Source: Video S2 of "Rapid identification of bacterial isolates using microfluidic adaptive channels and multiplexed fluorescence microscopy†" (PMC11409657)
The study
The authors build a two-layer PDMS-on-glass chip. A pressurised control layer presses down the ceiling of a flow channel, and liquid pumped through the channel pushes it partly open again. Fixed bacteria suspended in PBS are flowed through.

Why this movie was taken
It is an example recording of bacteria arriving in the chip, probably fixed E. coli, with the pump held at constant pressure (Video S1 is the comparison without pressure control). The text implies that the glass had no chitosan, the coating otherwise used to make cells stick. For Videos S1 and S2 cells were stained with Nile red, a membrane dye showing the cell outline; PDMS itself can also glow faintly. Single greyscale panel, wide-field fluorescence with inclined illumination, 100x oil objective. Frame interval and flow direction are not given. Scale bar 10 µm.

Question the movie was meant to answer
What happens to the bacteria and to the channel over time when pressure is controlled, and where do the cells end up?

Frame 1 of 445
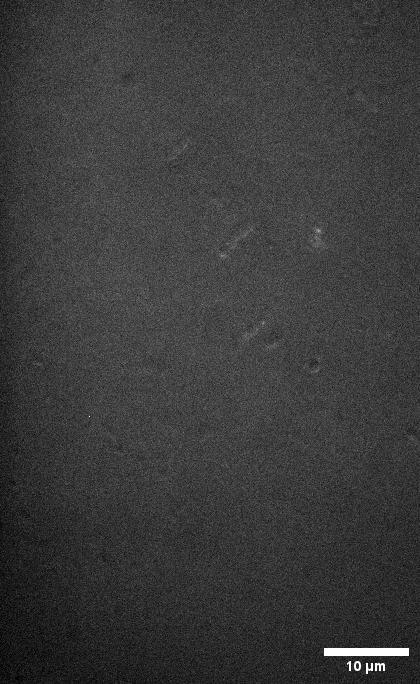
The system is a suspension of dead, chemically fixed rods, probably E. coli, carried in PBS between glass and a flexible PDMS ceiling. Fixation has stopped growth and swimming, so any movement these cells make must come from flow, Brownian motion or contact with the walls. Nile red partitions into envelope lipids, so a cell lying in focus should show as a bright outline. The control layer presses the ceiling down while pumped liquid pushes it up, and the balance sets the gap. Where that gap approaches a cell's width, roughly 1 µm in E. coli, a rod should be forced flat and could be wedged. Without chitosan, the negatively charged envelope and glass should adhere weakly, so the movie tests whether confinement alone can bring cells to rest, and where.

At the start the channel holds almost no recognisable bacteria. The dim, nearly even glow probably comes from free dye, out-of-focus cells or PDMS. A few faint streaks about 4–5 µm long share a diagonal orientation, beside a small ring about 2 µm across and a brighter speck. They could be poorly stained or defocused cells, but marks on the PDMS or residue are equally plausible. One frame cannot show flow or the height of the ceiling.

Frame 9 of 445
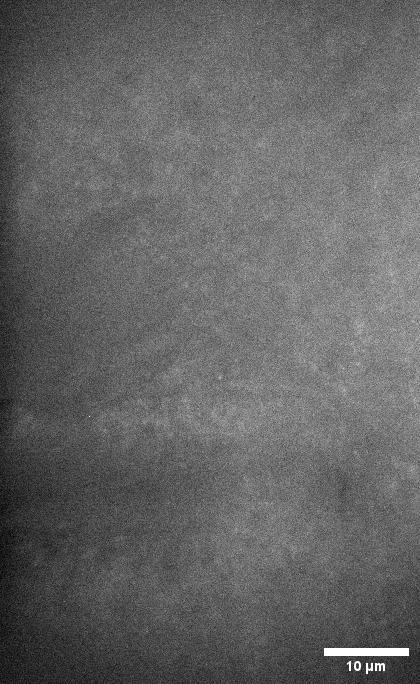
The channel or its focus changes state between frames 7 and 9, and no bacterium has been captured yet. Through frame 7 the faint streaks hold their places and shared orientation, so they are not free cells, which flow or Brownian motion would have shifted. All vanish together at frame 8. The same marks, in the same arrangement, emerge in the companion recording without pressure control, as its channel appears to open and its wall texture fades. They are therefore fixed to one wall, probably the glass, as residue or old stuck cells, so their loss here is better explained by a changed focal plane than by release.

By frame 9 a ribbed, mottled texture and a much stronger glow fill most of the view. The companion recording shows similar ribbing at this site, so it is probably the surface of the PDMS ceiling rather than cells blurred by movement. The control layer pressing the ceiling down into focus would explain both changes, though refocusing could look the same. The added glow may come from dye or from PDMS, and one frame cannot tell. No rod outline is resolved, so nothing shows bacteria settling or being trapped yet.

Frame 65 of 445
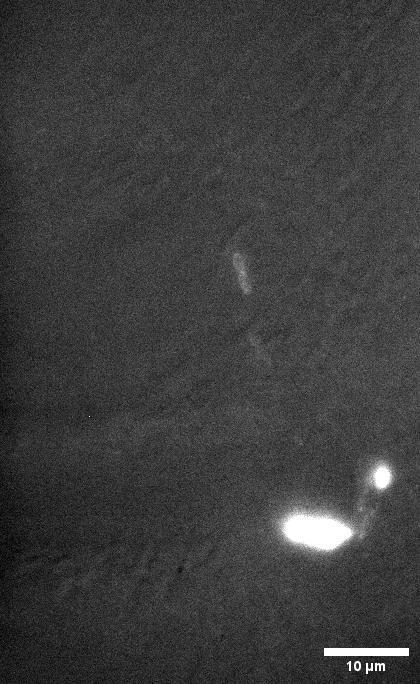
The channel is now capturing bacteria and holding them. Two solitary rods, each about 4–5 µm long, come to rest, one by frame 23 and another by 52, and neither shifts detectably afterwards. Without chitosan, the low ceiling probably wedges them, though adhesion is not excluded. A saturated mass lands at frame 24 and shrinks; at 43 it becomes longer and brighter again, and by 58 its glare has faded to a few slender rods in a narrow V. Bleaching cannot brighten cells, so at least one was added. Between 59 and 64 more saturated bodies land against these rods, as if held cells or a local narrowing catch newcomers.

Each stationary cell dims while its outline persists, so Nile red is probably bleaching; dye loss could contribute. Brightness therefore marks recent arrival rather than retention. The diffuse glow has also decayed smoothly since frame 9, as expected if newly exposed dye or PDMS bleaches, although a thinning liquid layer could add to this.

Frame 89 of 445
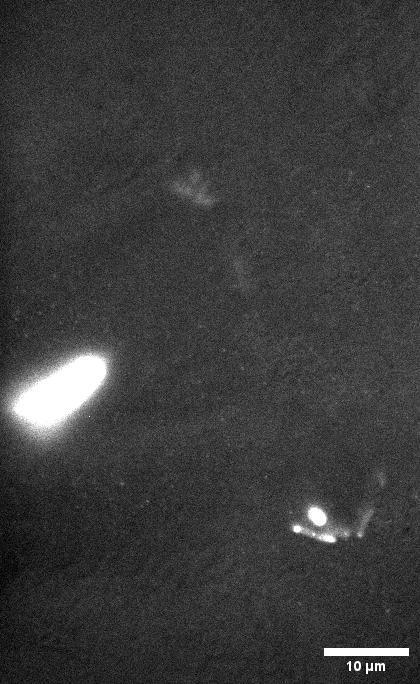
The channel keeps the bacteria it has caught and intermittently adds more, and one is now seen on its way in. From frames 65 to 78 the saturated mass dims in place until a chain of rods shows, the brightest about 5 µm long with a bright spot near each end. The smaller body beside it and the upper solitary rod also fade nearly to background without moving, which supports bleaching over release. The lower solitary rod is no longer discernible, so its retention is unproven.

Between frames 78 and 81 the fine wall texture fades while tiny specks appear, so the ceiling probably lifted slightly or focus shifted. The chain stayed put; if the ceiling did lift, these cells are either still clamped or partly adhering.

A faint clump appears farther up by frame 81. At 86 a blurred streak about 15 µm long crosses the open area to one side, and by 87 a rod lies on that clump, probably the same cell carried in by flow and stopped. A 2 µm body also lands against the chain at 86. At 89 a saturated body about 12 µm long appears in the same open area, probably enlarged by glare; whether it has stopped is unknown.

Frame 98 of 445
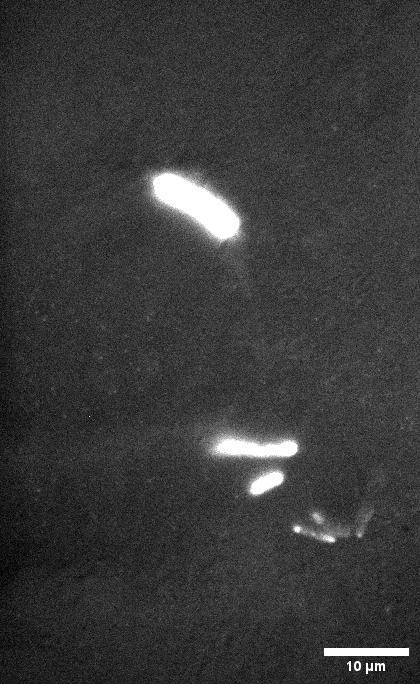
The channel delivers bacteria quickly and stops them abruptly. The large body seen at frame 89 had left its place by 91, when one of similar length lay about 20 µm closer to the chain and turned to a different angle. It is probably the same body, swept along by flow and then wedged, since it holds still through 98. As it bleaches, its glare shrinks to reveal a slender form about 10 µm long with a slight waist, more like two rods end to end or one filament than a bulky aggregate.

At 97 a faint streak appears upstream, if that path gives the flow direction; by 98 it is gone and a 4 µm rod lies between the long body and the chain. The streak may be this rod blurred in transit.

Another long body now overlies the faint clump farther up; whether it has stopped is unknown. The chain stays put while its 2 µm neighbour fades in place. Arrivals near held cells suggest a local narrowing or obstruction, though shared flow paths could also explain them.

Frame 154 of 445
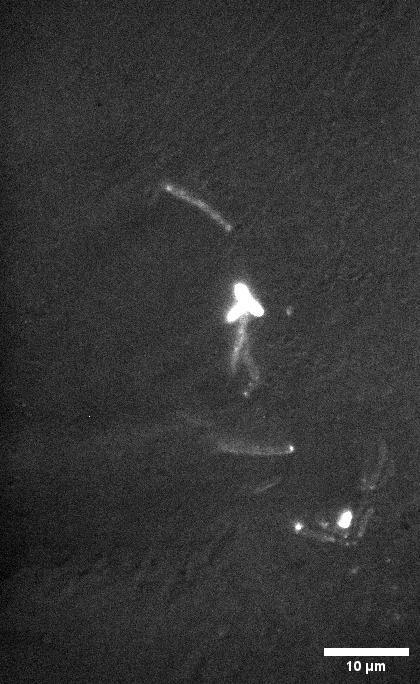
The channel is building a row of held bacteria, and the cells reach it from one side. At frame 105 a smeared rod points its sharp end at the row, with its tail trailing into the open area where the streaks at 86 and 97 crossed; at 106 it lies at rest by the long body. Flow therefore probably runs across the row rather than along it, and later cells landing farther from the chain need not mean that earlier ones block an upstream end.

Between 110 and 112 all held cells and the wall texture blur together while a 3 µm cell lands above the long body and a pair of rods lands beside the chain. At 113 everything is sharp in its old place and the texture is clearer than before. A brief ceiling lift that admits cells would fit, though a focus jolt is possible.

By 145 a rod about 7 µm long and a partner form a V just beyond the 3 µm cell, and at 153 a three-lobed cluster, probably several short cells, caps it.

The upper long body had indeed stopped: it fades in place to a thin, curved form about 9 µm long, brighter at its ends and middle, probably two rods joined end to end or a dividing cell fixed before separation. The 4 µm rod pales without moving, again fitting bleaching.

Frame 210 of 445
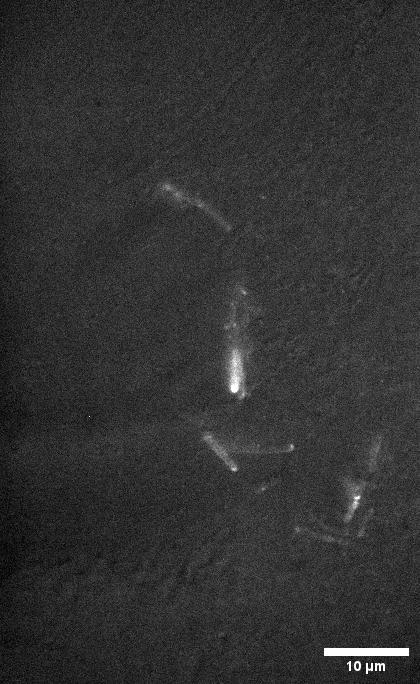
The channel keeps catching bacteria at sites already holding cells, and the way they arrive now shows that they come from the open area on one side of the row. A blurred body enters at the edge of that area at frame 168, and another at 178; each time the next frame shows a fresh rod in the row, at the chain by 169 and across the end of the long body by 179. At 205 a streak nearly 20 µm long crosses the same area, and at 206 a brighter rod, differently angled, lies on the one that had stopped beside the V by 194. Bleaching cannot brighten a cell, so this is almost certainly a second rod, probably the one seen in transit.

Saturated bodies also land on the outer end of the upper form by 161 and on the three-lobed cluster by 158 and 163. All fade in place into outlines and spots. Others collect beside the chain. Newcomers spread over several sites along the row instead of queuing at one, as expected if the row marks a narrowing that flow crosses, although held cells could also snag them.

As glare fades, rods about 5 µm long show bright edges and poles, as expected for Nile red in the envelope. No clear release is visible, but bleaching could hide the loss of faint cells.

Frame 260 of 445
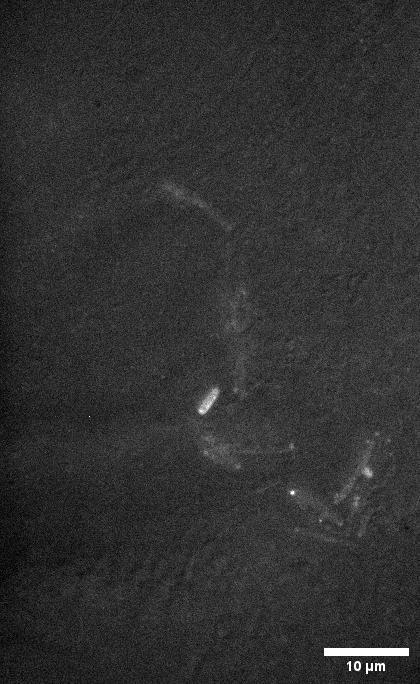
The channel records a cell's whole capture in one exposure. At frame 219 a trail about 30 µm long starts broad and faint in the open area, narrows and brightens toward the row, pauses as a bright spot by the faded 4 µm rod, then arches around and ends near the chain. At 220 a body about 3–4 µm long rests there. A brighter, sharper trail means that the cell slowed or came into focus, so it was probably braked as the gap closed and then deflected, perhaps by the held rod, before it stopped.

Other cells join occupied sites. By 218 a body with one intense pole lies on the cluster above the V. At 224 a saturated body lands across the long body's end, then turns by about 25° and shifts nearly 2 µm by 225, so stopping can take more than one step. A curved streak crosses the open area at 226, and at 227 a second body lengthens the newcomer at the chain to about 7 µm. At 235 a round body lands beside the chain and shrinks to about 2 µm as its glare fades. By 260 a 9 µm form lies there and a 4 µm rod just below the V.

Cell-sized streaks cross only one side of the row, and no rod comes to rest on either side, which fits a narrowing at the row. Captured cells bleach within tens of frames, but some polar spots outlast their outlines.

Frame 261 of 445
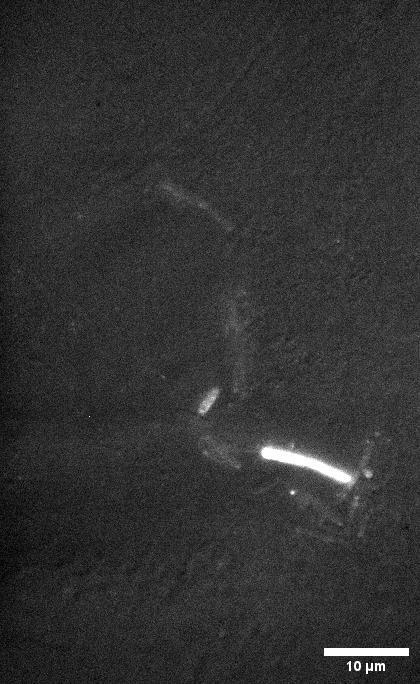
The channel has just delivered another strongly stained body to the occupied zone, and it got there within one frame interval. It is about 11 µm long, gently curved and saturated. One end meets the chain, while the other lies by the end of a faded slender form, so it spans the gap between two groups of held cells. This fits snagging by earlier captures, though a low ceiling there would act similarly. Its sharp ends argue against a short rod smeared by motion, but one frame cannot show that it has stopped. It is probably a filament or rods joined end to end; glare would hide any division site. Fixed cells do not grow, so it must have arrived at this length.

The 4 µm rod below the V dims markedly but stays put, as do its recognisable neighbours. So the newcomer dislodges no visible cell. Bleaching explains much of the dimming, although the rod's softer outline leaves room for a slight focus or ceiling shift.

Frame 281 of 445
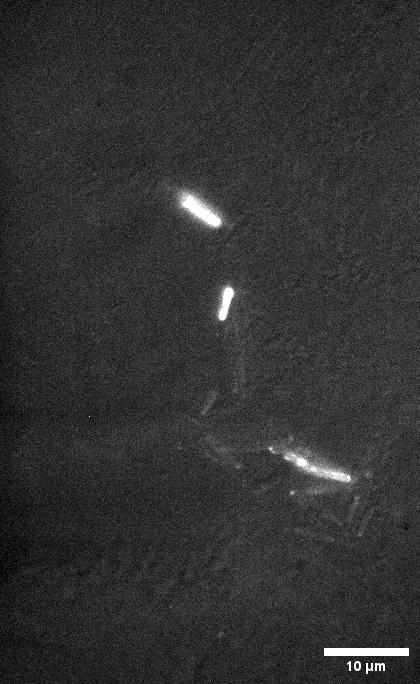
The channel keeps stacking bacteria onto occupied sites, and held cells still show no clear release. By frame 263 a rod about 4 µm long rests under the chain end of the long body. At 270 a bright wedge about 8 µm long tapers back toward the open side and ends squarely at the cluster above the V; by 271 a compact saturated cell lies there. The wedge is probably that cell, caught swinging into place as it stopped. By 274 another body, about 8 µm long, covers much of the long body. By 280 a body about 5 µm long overlies the faded upper form, where it remains at 281.

Before it was covered, the long body had dimmed to reveal two straighter segments meeting at a kink, which favours two rods joined end to end over one filament. Its middle probably flexed slightly between 261 and 264, as the new rod arrived, perhaps pushed by flow or by that rod while both ends stayed anchored.

The 4 µm rod below the V keeps fading in place, supporting bleaching over a focus shift. Newcomers land on separate sites in turn, so no single site captures everything; several parts of the row act in parallel.

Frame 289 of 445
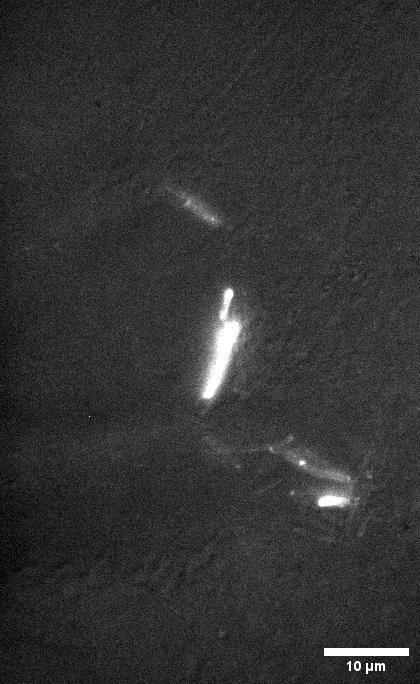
The channel adds two more bodies to occupied sites, and one is again seen in transit. At frame 282 the held cells and wall texture blur together while a very bright body appears beside the chain. By 284 the held cells are sharp again in their old places. A brief ceiling lift could admit a thick body, as may have happened at 110–112, but a focus jolt would look the same. If the ceiling did rise, these cells probably moved with it. The newcomer's glare shrinks to about 3–4 µm beneath the long body.

At 288 a slanted rod sweeps broadside through about 11 µm during one exposure. By 289 a body of similar length, 9 µm, lies over the V, probably that rod, turned by about 30° and stopped beside held cells. It came across the row from the same open side as the earlier streaks, which strengthens the view that flow meets the row broadside. A rod that long swept sideways could catch on several points at once.

The upper form's newest cell had stopped: it and the long body's cover fade in place, some bright spots persisting.

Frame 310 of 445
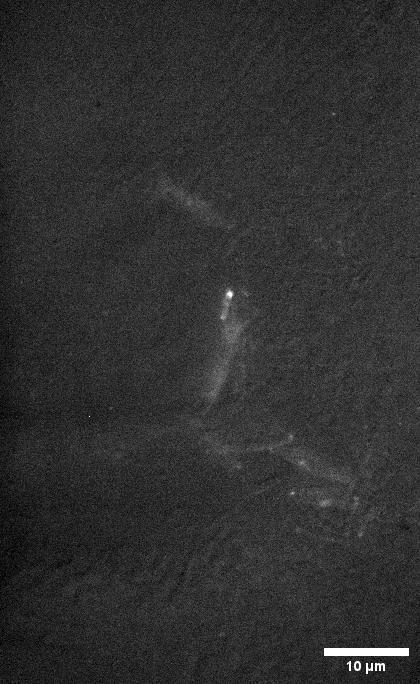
The channel holds what it has caught but adds no clear new rod over this stretch. The long body over the V had indeed stopped: between frames 289 and 310 it keeps its place and angle while fading from saturated to a faint haze. Its upper end now looks forked, probably because the older V cells are showing through again. The short cell beneath the long body also dims in place, and neither leaves a gap or a trail, so bleaching fits better than release.

Most of this dimming comes by about frame 299 and then slows, as expected when intact dye runs down. The 3–4 µm rod capping the V keeps one bright pole, perhaps a local lipid-rich store of Nile red.

The pause may simply reflect random supply, or the ceiling or held cells may be restricting entry. Tiny specks that appear only briefly could be small material still passing through, but camera noise is possible, so they do not prove flow.

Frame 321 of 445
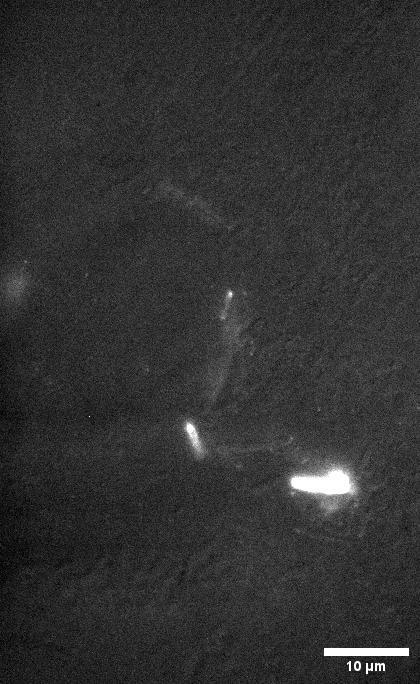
The channel is catching bacteria again, so the recent pause was not a lasting blockage; irregular supply is a simpler explanation. By frame 311 a heavily stained body has landed on the chain. It holds its place while its saturated area shrinks from about 9 to 7.5 µm long by 321, revealing a narrow end and a broader lobe, probably two or more cells clumped together. Its glare hides the chain, so whether that moved is unknown.

By 316 a rod 4–5 µm long has stopped between the V and the long body, and by 321 it has faded in place, its end nearest the V staying brightest. At 319 only, a dimmer arm extends from its other end toward the chain. At 320 the arm is gone and a weak haze has appeared against the body on the chain, where it remains at 321. The arm is therefore probably the trace of a second, fainter cell sliding past the held rod to the chain: contact with one held cell does not always trap, but the row caught it about 10 µm farther on.

A hazy patch at the edge of the open, entry side at 321 may be an out-of-focus or moving cell.

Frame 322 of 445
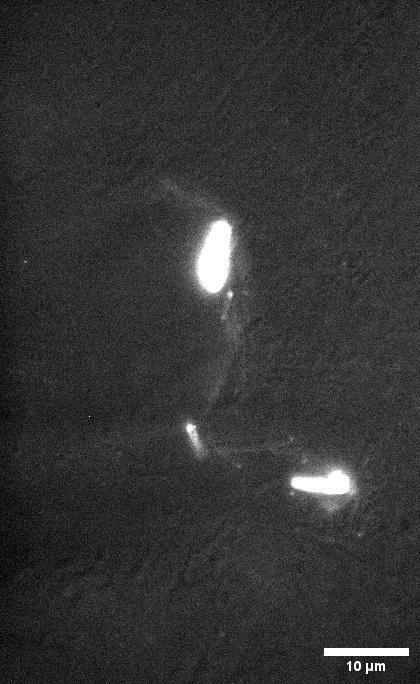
The channel delivers another heavily stained body to the occupied zone within one frame interval, and it fills the gap between two held groups. About 8.5 µm long, it reaches from the end of the faded upper form to the bright pole of the rod capping the V. That pole has not moved, so the arrival dislodged no visible neighbour. The body is up to 4 µm across, far wider than one E. coli, and broader at one end. Glare inflates it, but several clumped cells are likely. Whether it has stopped is unknown.

The hazy patch far from the cluster has vanished in the same interval. It may have been this body, out of focus about 24 µm away and then swept in. That would mean an approach across the row of held cells, as with the rod at 288, though a separate passing cell is equally possible.

The rod between the V and the long body keeps fading in place, consistent with bleaching.

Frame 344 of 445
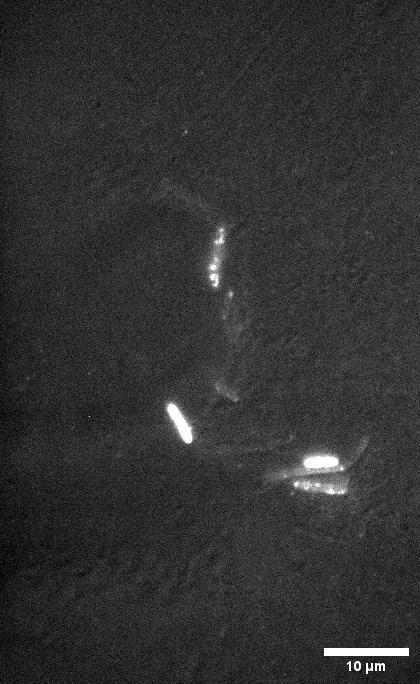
The channel is capturing bacteria faster than in the last stretch, with five new bodies, all beside or on held cells while open areas stay empty. At frame 325 a faint trail leads in from the open side and ends in a bright rod 4–5 µm long just short of the chain. At 326 that rod is gone and a curved 5 µm rod meets the far end of the body on the chain, about 10 µm away. It is probably the same cell, which paused and was then carried on, so a first contact need not hold. Also by 326 a 4 µm rod rests below the V. By 333 a tapered form about 10 µm long lies along the chain. By 344 a 5 µm rod covers the fading one between the V and the long body, and a 4 µm rod lies against the tapered form; whether these two have stopped is unknown. Cells held earlier stay put, as does the wall texture, so the gap is probably steady.

The body near the V had stopped. It narrows to a 7 µm row of bright spots, so glare made my clump of several cells look likelier than it was. The body on the chain also turns spotted. The spots could be lipid-rich deposits, poles or septa, or membrane clumped by fixation, outlasting dimmer envelope dye.

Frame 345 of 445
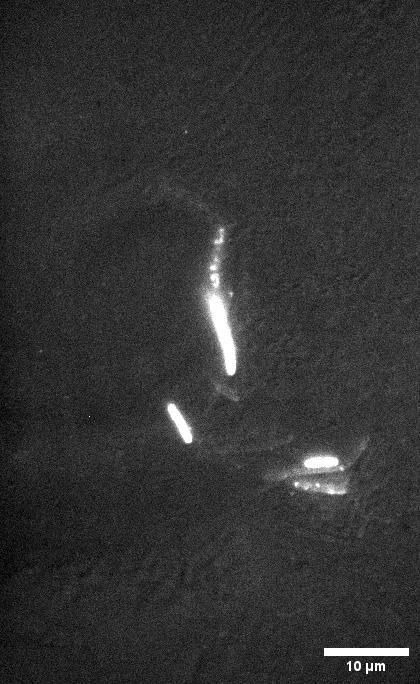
The channel has delivered another heavily stained body to an occupied site within one frame interval, and it spans the V. About 10 µm long, it reaches from the lower end of the spotted row to just above the faded rod below the V, joining two held groups. Neither group, nor the bright pole of the rod capping the V, shifts detectably, so the newcomer probably snagged on or slid over these cells without dislodging them.

Its lower end is slim and sharp, while its upper end is broader and hazier. It may be tilted there, riding over held cells, or two cells may overlap; glare hides any septum. Whether it has stopped is unknown.

The two rods left uncertain at frame 344 keep their places and angles as their glare shrinks slightly, so both had probably stopped. The spotted row dims in place, consistent with continued bleaching.

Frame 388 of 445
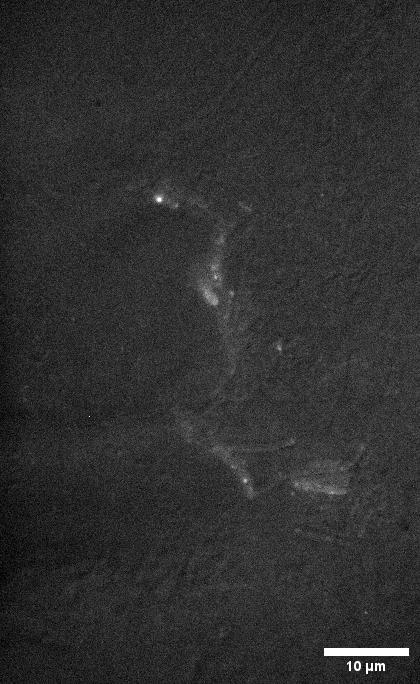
The channel keeps catching bacteria on or beside held cells, and most caught earlier are still in place but nearly bleached out. The body spanning the V had stopped: by frame 352 its glare gives way to a mottled form about 9 µm long with no obvious septum, so a single filament is now more plausible, though joined or overlapping rods remain possible. The two rods beside the long body and chain also fade without moving.

Short bodies stop by the outer end of the upper form at 356 and on it at 370. At 373 a curved rod about 7 µm long lies between the long body and the chain. At 377 a 2 µm cell lands on the top of the spotted row, but by 379 it has turned and moved off, and by 380 it rests about 3 µm away, just beyond the row on the side opposite the entry. This is a short slip of a held cell; its small size may let it pass where longer rods catch. At 380 another body lands against the spotted row. The rest keep their places through 388 as they fade.

A speck about 1 µm across also stays in open space beyond the row from 361. It could be a membrane fragment or debris, perhaps adhering. At 388 brightness greatly under-reports how many cells are held.

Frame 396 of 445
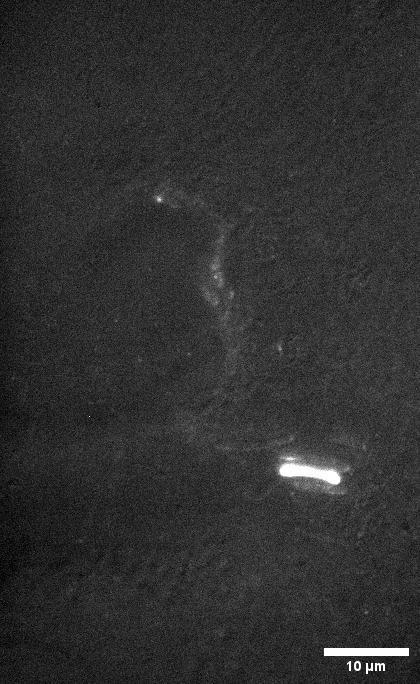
The channel loosens a cell it had held and stops it again farther along, the clearest release so far. A heavily stained body lands by frame 389 on the faded spotted rod beside the chain and, apart from turning slightly at 391, stays there through 395 while its glare shrinks to about 7.5 µm long. At 396 that site is empty, and a body of the same length, brightness and swollen end lies about 10 µm away on the chain, turned by roughly 25°. A fresh arrival should look more saturated, so this is probably the same cell, dragged by flow and snagged again.

The spotted rod beneath it has vanished too, probably pulled along; a short bright stripe beside the newcomer may be part of it. The thin rod nearby and the other held groups stay put. The wall texture stays as sharp as before, unlike at 282, so no ceiling lift or focus change is evident; flow pushing on a weakly held cell is enough to explain the slide. Holding for several frames does not guarantee capture.

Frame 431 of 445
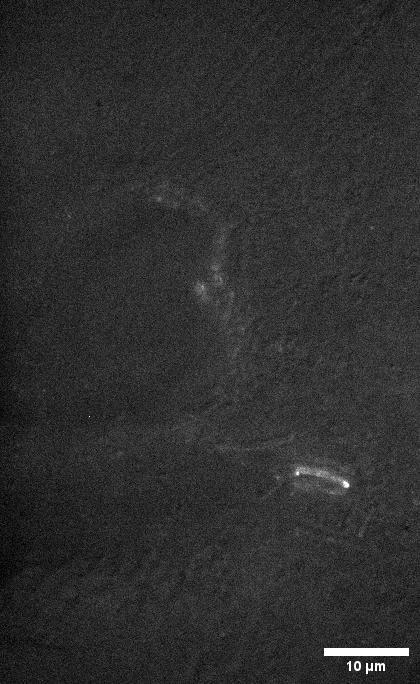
The channel lets the dragged cell settle in steps and frees another cell after holding it briefly. Between frames 396 and 399 the heavily stained body slides nearly 2 µm farther and turns slightly, then keeps its place and angle through 431. The short stripe beside it is gone by 402, leaving its link to the lost spotted rod unresolved. As Nile red bleaches, the glare gives way to one curved outline about 6 µm long with bright poles and no clear septum, probably a single long cell.

At 397 a short rod with one bright end and a dim tail stops in open space on the entry side, away from any held cell I can see. It stays there for seven frames, fading and creeping slightly, so capture does not require a visible neighbour. At 404 it is gone, and a weak body lies against the near end of the dragged cell, about 13 µm away. It was probably carried there by flow, as the dragged cell had been.

Older groups stay put and fade. At 429 a streak about 8 µm long crosses the open side, and at 430 a hazy body about 2 µm across lies against the row, 11 µm farther on, probably the same cell. At 431 it is dimmer but in the same place.

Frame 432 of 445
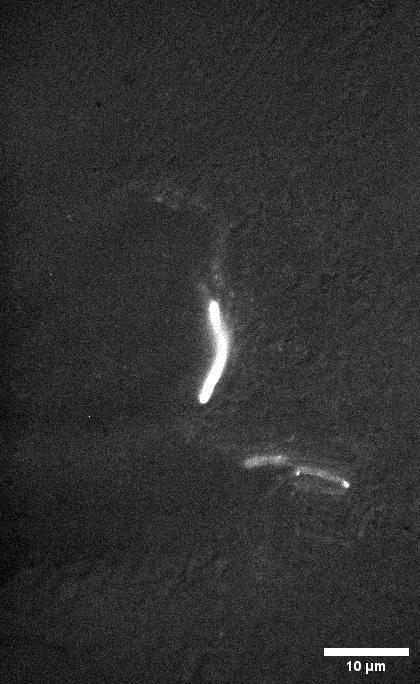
The channel has delivered two bodies to the occupied zone within one frame interval. A saturated, gently bent form about 12 µm long now lies over the V, from just below the spotted row toward the faded long body. Its near-even width and crisp ends argue against motion blur or a bulky clump, so a filament or two joined rods is likely; glare would hide a septum. The bend could be its fixed shape or come from flow pressing it against held cells.

The other, a 5 µm rod, lies almost end to end with the dragged cell, which does not shift. It is much dimmer than most newcomers, so it may be weakly stained, slightly out of focus, or an already bleached cell carried in.

The hazy 2 µm body beside the spotted row is fainter still but keeps its place. Its signal has fallen by about a fifth in each interval since 430, a steady decline that fits bleaching of a captured cell better than being swept on, although glare from the new long body now adds to its site. Whether either newcomer has stopped is unknown.

